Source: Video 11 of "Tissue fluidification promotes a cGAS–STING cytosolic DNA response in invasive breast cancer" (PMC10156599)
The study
The authors use MCF10.DCIS.com cells, an oncogenic H-RAS variant of the human breast line MCF10A that models ductal carcinoma in situ. The cells express the endosomal small G protein RAB5A when doxycycline is added. The study asks how RAB5A changes the mechanics, movement and gene expression of dense cell sheets, and whether the DNA sensor cGAS and its partner STING are involved.

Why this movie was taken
It is a scratch-wound migration test with drugs. Confluent sheets, seeded at jamming density, were scraped with a pipette tip and filmed with a 10x objective. The images are greyscale transmitted light (apparently phase contrast), with no fluorescent marker. There are six panels. Top row: control (CTR) cells; bottom row: RAB5A cells. Columns, left to right: no inhibitor (vehicle), H151 (STING antagonist, 4 μg/ml), RU.521 (cGAS inhibitor, 7 μg/ml). One picture every 15 min for 48 h; no clock is printed. Scale bar 150 μm.

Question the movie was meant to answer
How does wound closure compare between control and RAB5A sheets, with and without cGAS or STING inhibition?

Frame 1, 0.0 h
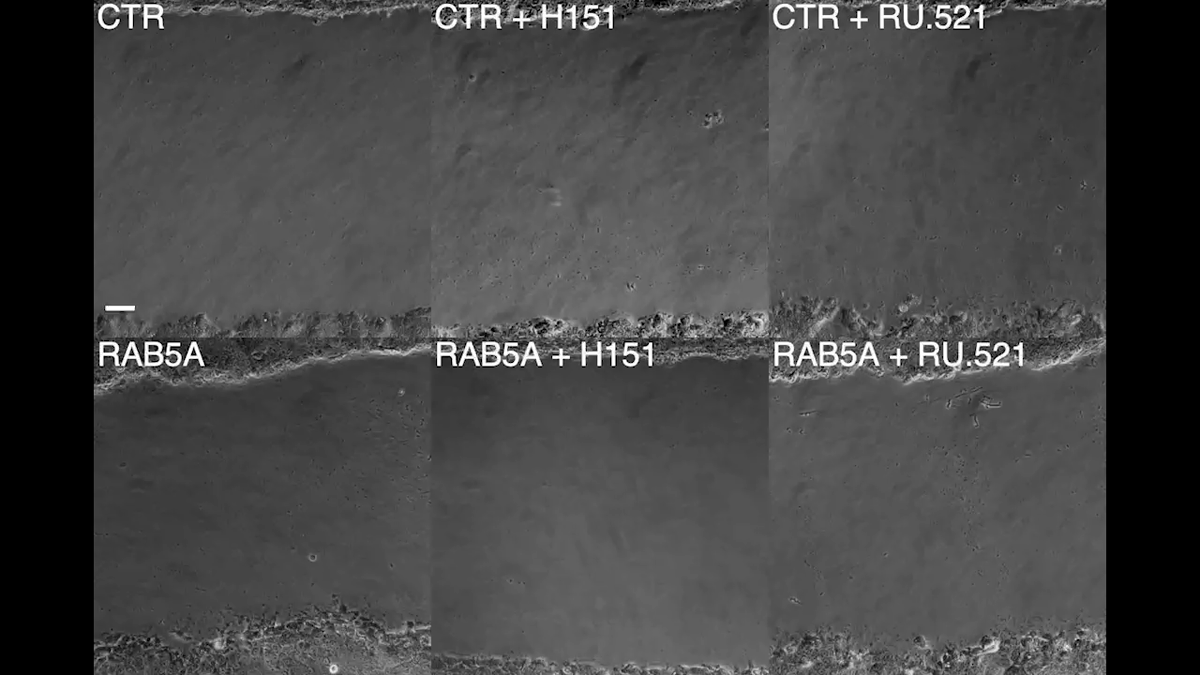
Each panel holds two facing edges of a breast epithelial sheet whose middle has just been scraped away. MCF10.DCIS.com cells packed to jamming density are held by cadherin junctions and crowding, so neighbours rarely exchange places. A wound removes that confinement on one side. In epithelia generally, edge cells then extend lamellipodia, grip the substrate through integrins and pull on followers through their junctions. How far the movement spreads inward depends on whether the sheet stays jammed or flows.

RAB5A drives early endosome formation. In earlier work its elevation altered integrin, cadherin and growth-factor-receptor trafficking and reawakened long-range, coordinated flow in dense, arrested epithelia [PMC12442610]. The drugs ask whether cGAS, which senses cytosolic DNA, and STING, its downstream partner, contribute to wound closure, with or without RAB5A.

At this moment no sheet has visibly begun to migrate. The gaps are bare apart from scattered debris, and the margins are ragged and in places phase-bright, probably where cells were torn, rounded or piled up by the tip; no broad lamellipodia are resolved. The wounds differ in width: roughly 1.2 mm for RAB5A and RAB5A + RU.521, about 1.4 mm for CTR + RU.521, and nearer 1.5 mm in the others. Distance advanced by each edge will therefore be a fairer comparison than time to closure.

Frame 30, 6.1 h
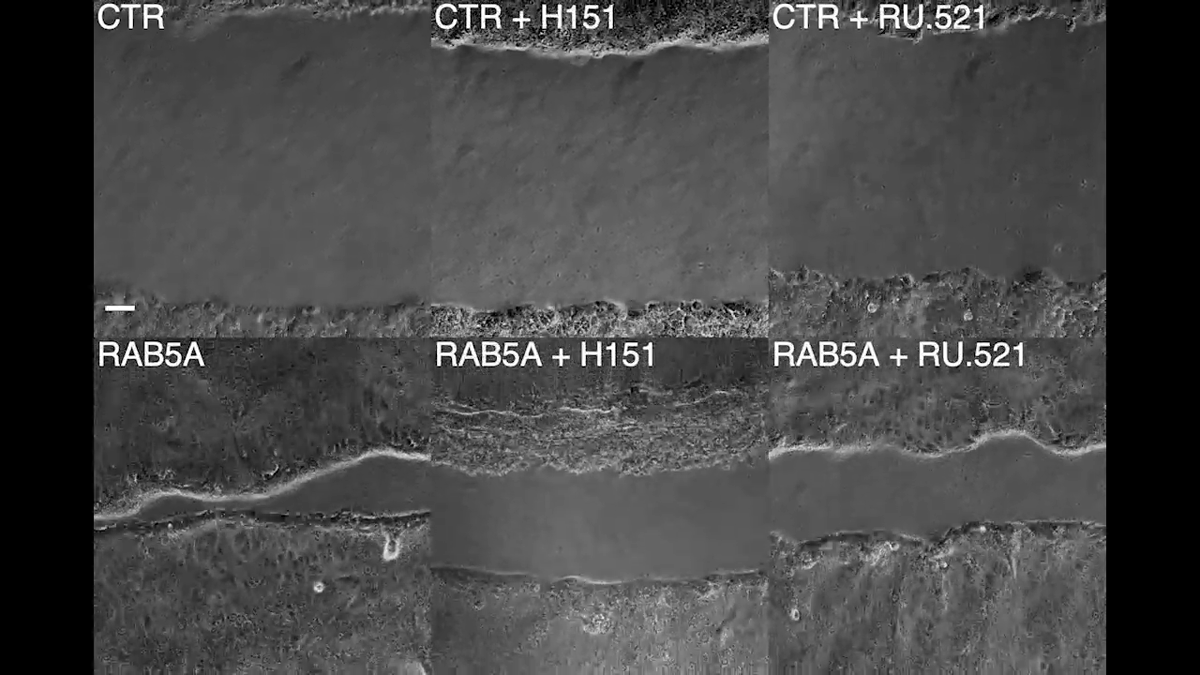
RAB5A sheets have begun flowing into their wounds as connected tissues, while control sheets remain nearly stalled. Each RAB5A edge has advanced roughly 450–530 μm, starting within the first 1–2 h and gaining speed steadily, leaving the two fronts almost touching at one end. The motion reaches well behind the front: a rounded body that began roughly 250 μm inside the sheet was carried about 400 μm forward. It lags the edge, so the tissue is probably stretching as it travels. Six hours is too short for division to explain this; RAB5A-unjammed cells are probably pulling together through intact junctions.

Untreated control edges gained at most about 50 μm, and drug-treated controls roughly 70–180 μm. Neither inhibitor prevents the RAB5A response: edges moved about 400–550 μm with H151 or RU.521. So cGAS–STING does not appear essential for starting it, though single fields cannot exclude modest slowing. One RAB5A + H151 margin trails wavy ridges, possibly folded tissue re-spreading, which could inflate its advance.

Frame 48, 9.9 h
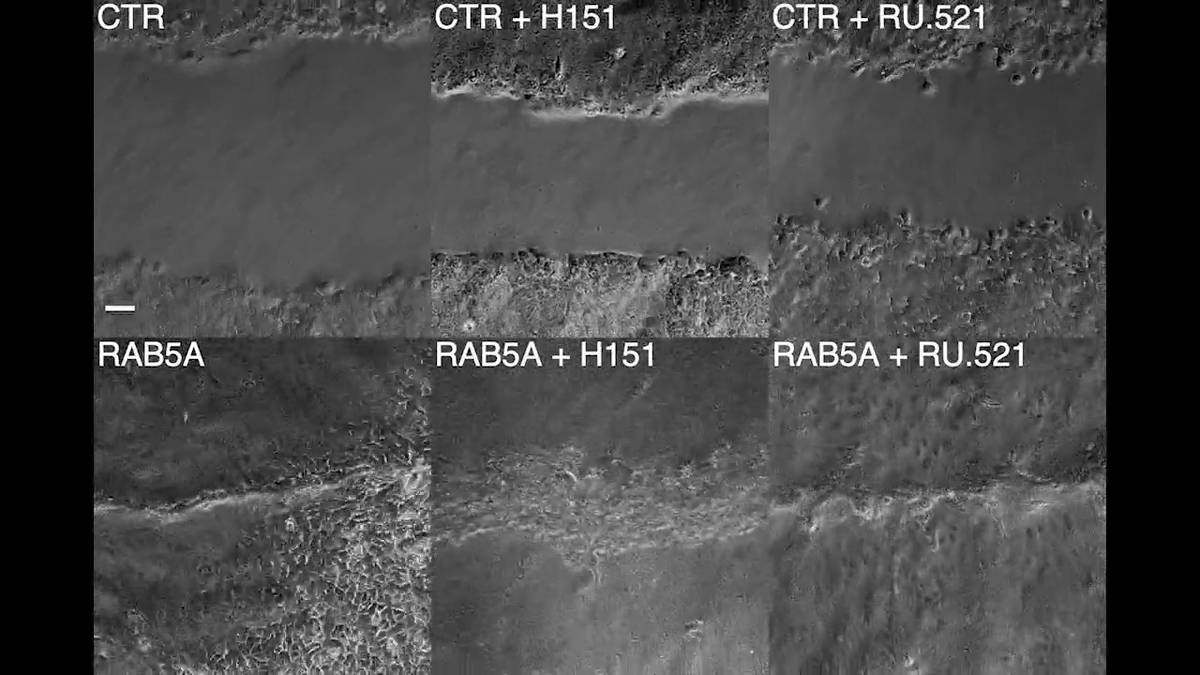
All three RAB5A wounds have closed, and edge advance has stopped where the sheets meet. RAB5A and RAB5A + RU.521 sealed by about 8 h, RAB5A + H151 by about 8.6 h, with opposing edges converging at roughly 220–250 µm/h. The textured RAB5A + H151 band keeps a recognisable boundary, so those sheets do not visibly mix. Its ridges broke up and faded, supporting re-spreading of folded tissue. Contact has not locked the RAB5A join in place: one end of the seam has already drifted about 100 µm into the facing sheet. Neither inhibitor prevents RAB5A-driven closure.

After sealing, RAB5A cells at that same end of the seam became individually outlined, a change that spread through both sheets. Stretched cells may be growing taller and regaining bright borders now that the gap is filled, or loosening their junctions; a focus change is possible.

Controls are no longer stalled: since 6.1 h, edges gained about 130–160 µm untreated and 200–280 µm with either drug, leaving gaps near 1.1 and 0.7 mm. CTR + RU.521 margins look looser, with a few cells ahead. Drug action or well-to-well variation could explain the difference.

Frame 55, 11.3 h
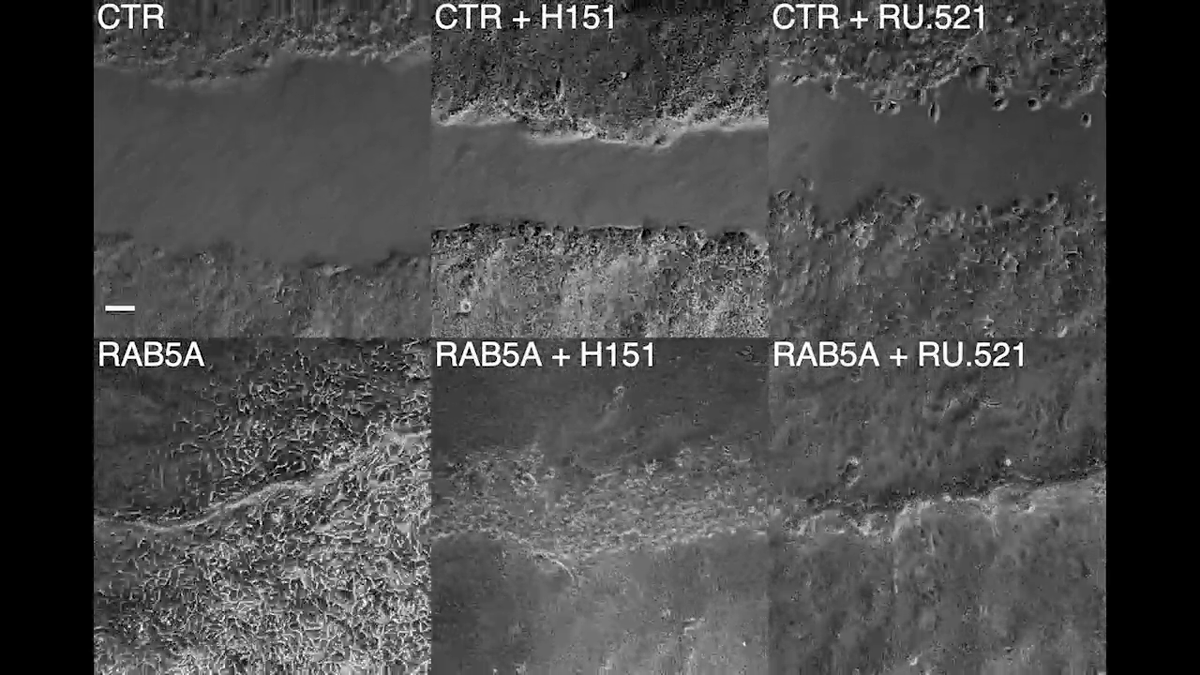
Control sheets are now moving in earnest, a delayed start rather than an inability to migrate. Each untreated edge advanced about 100 µm in 1.4 h, against about 170 µm in the whole first 10 h, narrowing the gap to about 0.9 mm. Edges with H151 or RU.521 gained about 110–140 µm, leaving gaps of 0.4–0.5 mm, so neither drug slows controls here. Cells behind the front may be gradually released from jamming as tension reaches inward. CTR + RU.521 cells still lead singly ahead of a loose margin.

In the closed RAB5A sheet, the outlined state swept along both sides of the seam at about 600 µm/h, too fast for cells crawling there. Neighbours may be relaying a mechanical or chemical signal, or a change in sheet height or focus may be crossing the field. Bright outlines alone need not mean loosened junctions: they are the ordinary look of dense control sheets in the study's other phase-contrast movies. The seam also tilted further, one end moving about 150–200 µm into the facing sheet while the other began to drift the opposite way. This is real tissue motion, so the joined sheets are still mobile. Both inhibitor-treated RAB5A sheets lack the sweep, but one field each cannot link it to cGAS–STING.

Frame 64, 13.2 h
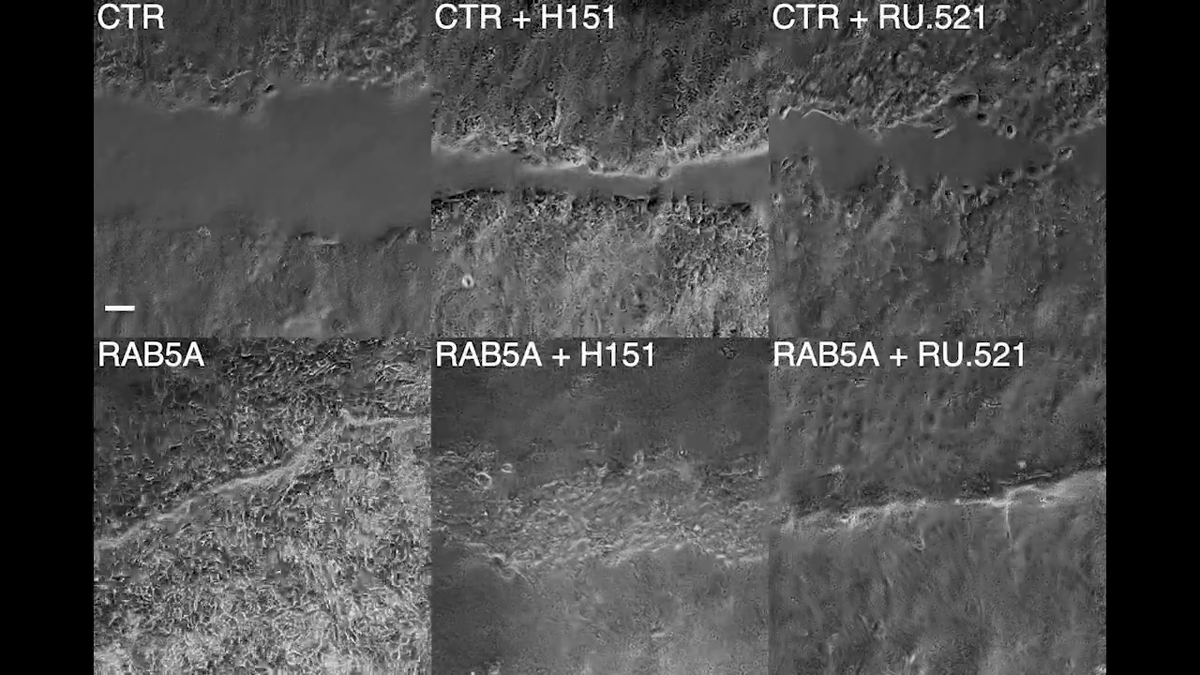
Control sheets are now flowing into their wounds, and the movement clearly includes cells behind the margin. In CTR + H151, a rounded body that sat about 400 µm inside one sheet was carried roughly 130 µm forward, as far as the edge itself, although it had barely moved before about 9.5 h. This supports inward-spreading release from jamming. Untreated gaps narrowed to about 0.65 mm; with H151 they are 0.1–0.2 mm, and with RU.521 mostly about 0.2 mm. Control edges converge at about 140 µm/h over this interval, still well below the 220–250 µm/h of RAB5A, so RAB5A's advantage includes both earlier onset and faster flow. Neither drug slows controls. In CTR + RU.521, the sheet is overtaking many of its single leaders, leaving a more continuous margin.

In RAB5A, outlined cells now span nearly the whole sheet, and the seam tilted further, its two ends drifting roughly 100 µm in opposite directions. This suggests unbalanced forces across joined, still-mobile sheets. The RAB5A + RU.521 seam straightened into a ridge, possibly under tension or compression. The RAB5A + H151 band pushed part of its boundary up to about 100 µm further into the facing sheet.

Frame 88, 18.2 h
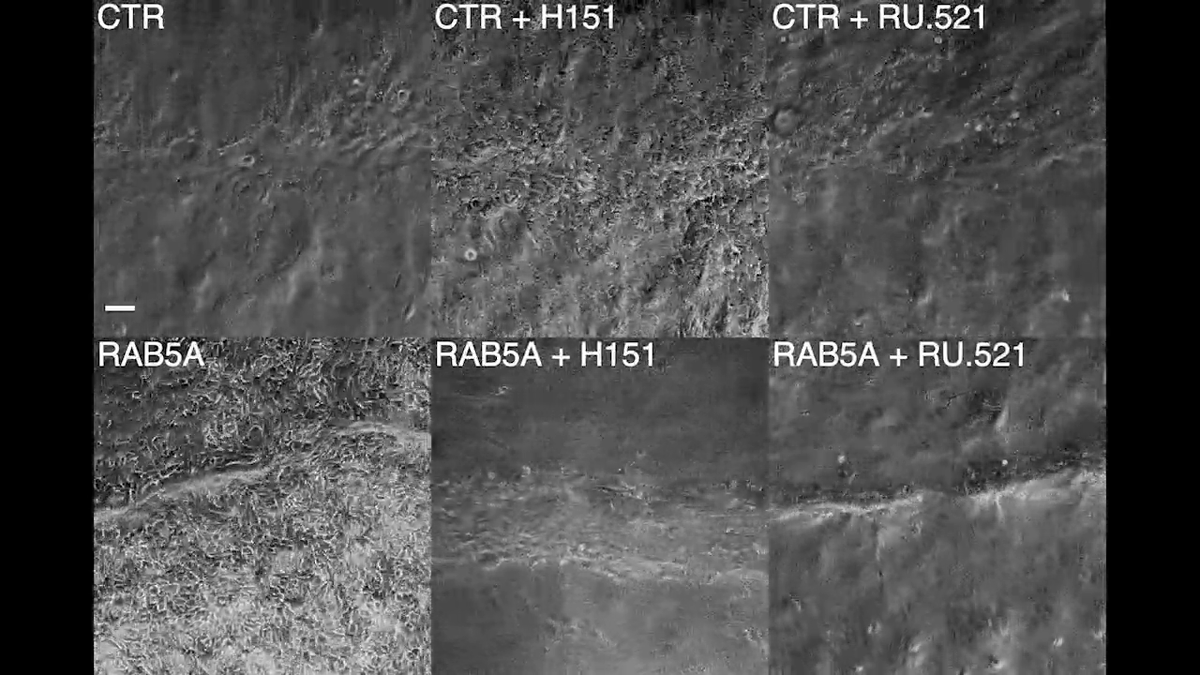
The control sheets have finished closing, so every wound is now sealed. CTR + H151 and CTR + RU.521 sealed by about 15 h, and untreated control by about 17 h. The untreated edges kept converging at roughly 160 µm/h until they met, about two-thirds of the RAB5A rate, so late release from jamming explains part of the deficit and slower flow the rest. cGAS–STING inhibition again did not hinder controls, although initial gaps varied. Control seams are faint, whereas RAB5A and RAB5A + RU.521 keep ridges, possibly because their faster fronts collided and piled up.

The RAB5A seam partly reversed its tilt: one end shifted back about 150 µm and the ridge broke midway. Joined sheets are probably still rebalancing forces while cells remodel contacts across the join. Outlined cells persist there, and CTR + H151 now shows similar texture across its seam, so that appearance does not require RAB5A. The RAB5A + H151 band is flatter and smoother, and its boundary moved roughly another 100 µm into the facing sheet, consistent with continued re-spreading.

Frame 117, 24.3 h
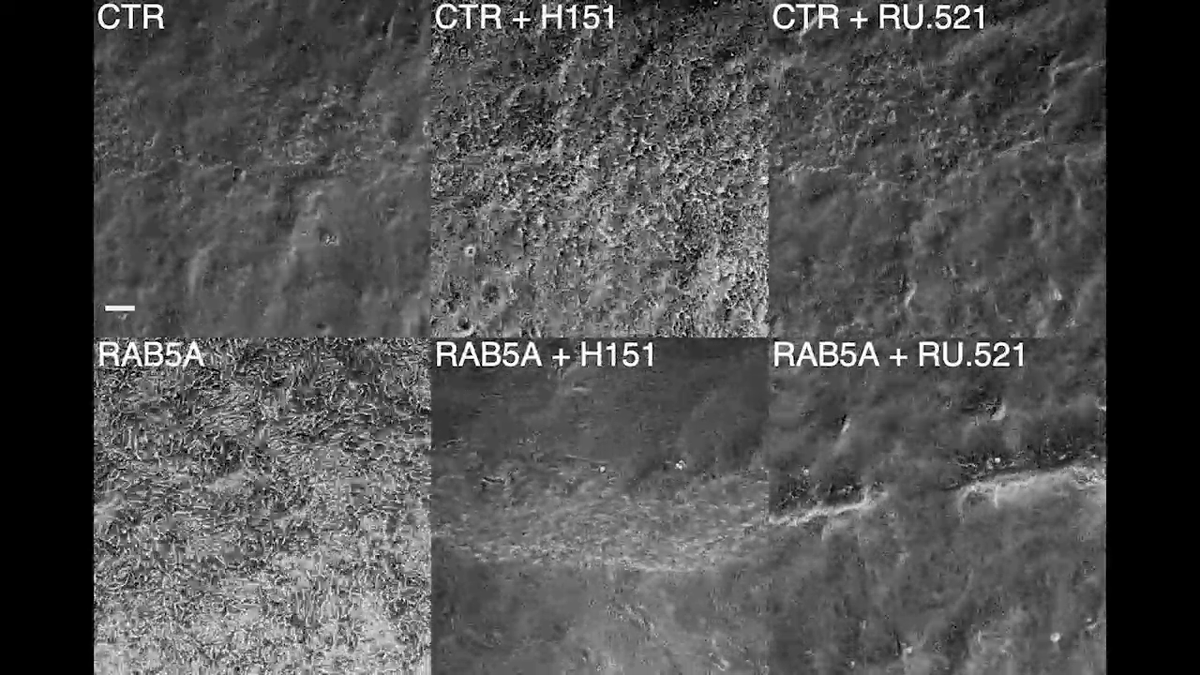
The sealed sheets are now remodelling their joins rather than closing wounds. In RAB5A, the seam ridge shortened and faded between about 20 and 24 h, leaving only short remnants among outlined cells that align in small patches, with no common direction across the sheet. Cells piled along the join are probably spreading and intercalating into the joined sheet, which fits tissue that still rearranges after closure. RAB5A + RU.521 retains most of its ridge, although a central gap widened to roughly 350–400 µm. Slower remodelling with cGAS inhibited is possible, but so is a larger initial pile-up.

In CTR + H151, the outlined state spread from the seam region through nearly the whole field over these six hours, more gradually than the RAB5A sweep. No bare holes opened, so any retraction or junction loosening is limited; a focus or height change remains possible. Untreated and RU.521 controls changed little, consistent with renewed confinement. RAB5A + H151 keeps its textured band, but its lower boundary reversed, retreating roughly 100–150 µm toward the sheet it came from, so this tissue is still mobile.

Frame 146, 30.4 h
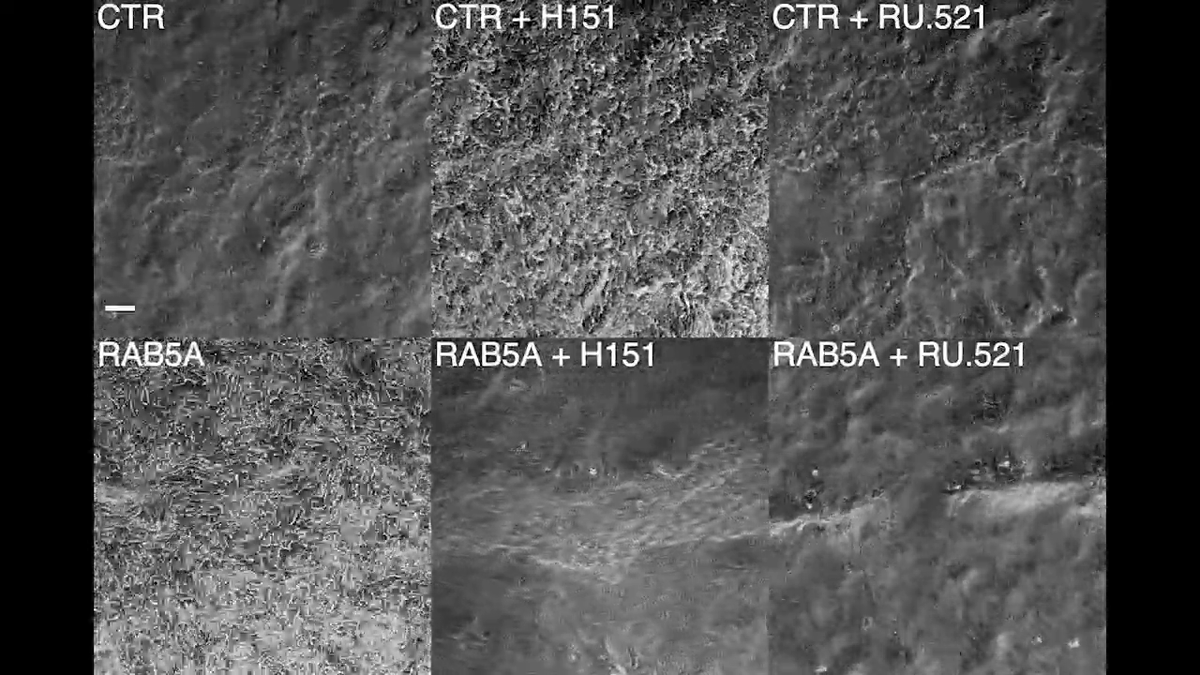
The joined sheets go on rearranging, and STING inhibition does not stop this in RAB5A cells. In RAB5A + H151, one end of the textured band shifted about 150–200 µm into the facing sheet, so the band now slants and its streaks run along the slope. The whole tissue is probably shearing under unbalanced forces, much as the RAB5A seam tilted earlier. Tissue fluidity after closure therefore seems to survive the drug.

In RAB5A, the last seam remnants became less distinct, and the tissue around the central one swayed by up to about 100 µm, first one way and then back after about 28 h. This back-and-forth motion shows continued local flow. By contrast, structures in untreated and RU.521 controls drifted only slowly, by some tens of micrometres, so those sheets look close to arrested again. The RAB5A + RU.521 ridge also softened, one half dimming and the other broadening, so piled cells are probably spreading slowly; its central gap did not clearly widen further.

CTR + H151 cells coarsened into clumps and aligned strands, possibly through contraction or local piling, though focus may contribute. The other controls otherwise changed little.

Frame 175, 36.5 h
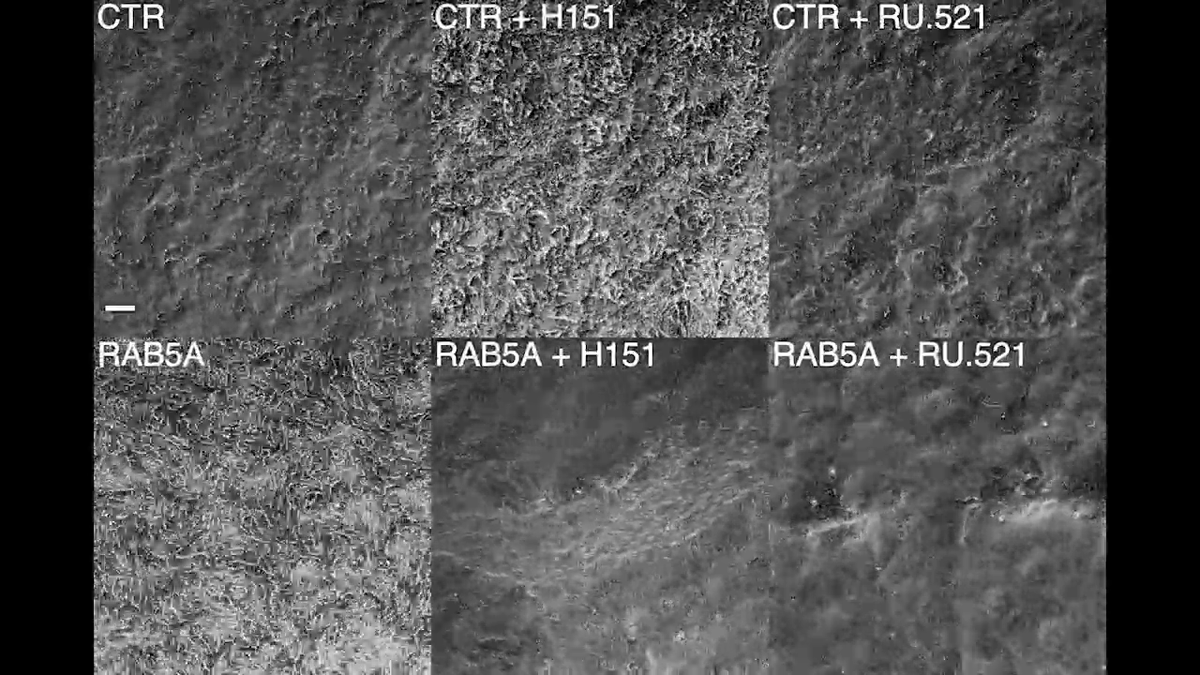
RAB5A tissue is still flowing long after closure, whereas control tissue hardly moves. In RAB5A + H151, the textured band kept shearing: one end moved roughly another 150–200 µm into the facing sheet while the other barely shifted. That is only about 30 µm/h, far below closure speed, and suggests slow flow under persistent unbalanced forces despite STING antagonism. In RAB5A, the old join is no longer distinguishable, and tissue continued to wander by 100–200 µm, different regions in different directions, as expected of local rearrangement.

The RAB5A + RU.521 ridge shortened and dimmed in both halves, with one remnant now isolated and the central gap slightly wider. Piled cells are probably still spreading into the sheet, so cGAS inhibition has at most slowed this process.

Untreated and RU.521 control structures stayed within roughly 50 µm of where they were, consistent with renewed confinement, although their relief still changed: the CTR + RU.521 line shrank to a short fragment, and untreated tissue lost some of its broad relief. Individually outlined cells have begun to appear in both, so the outlined state needs neither RAB5A nor a drug. Cells may be packing more densely and growing taller; focus could contribute. CTR + H151 stays clumped, with no bare holes.

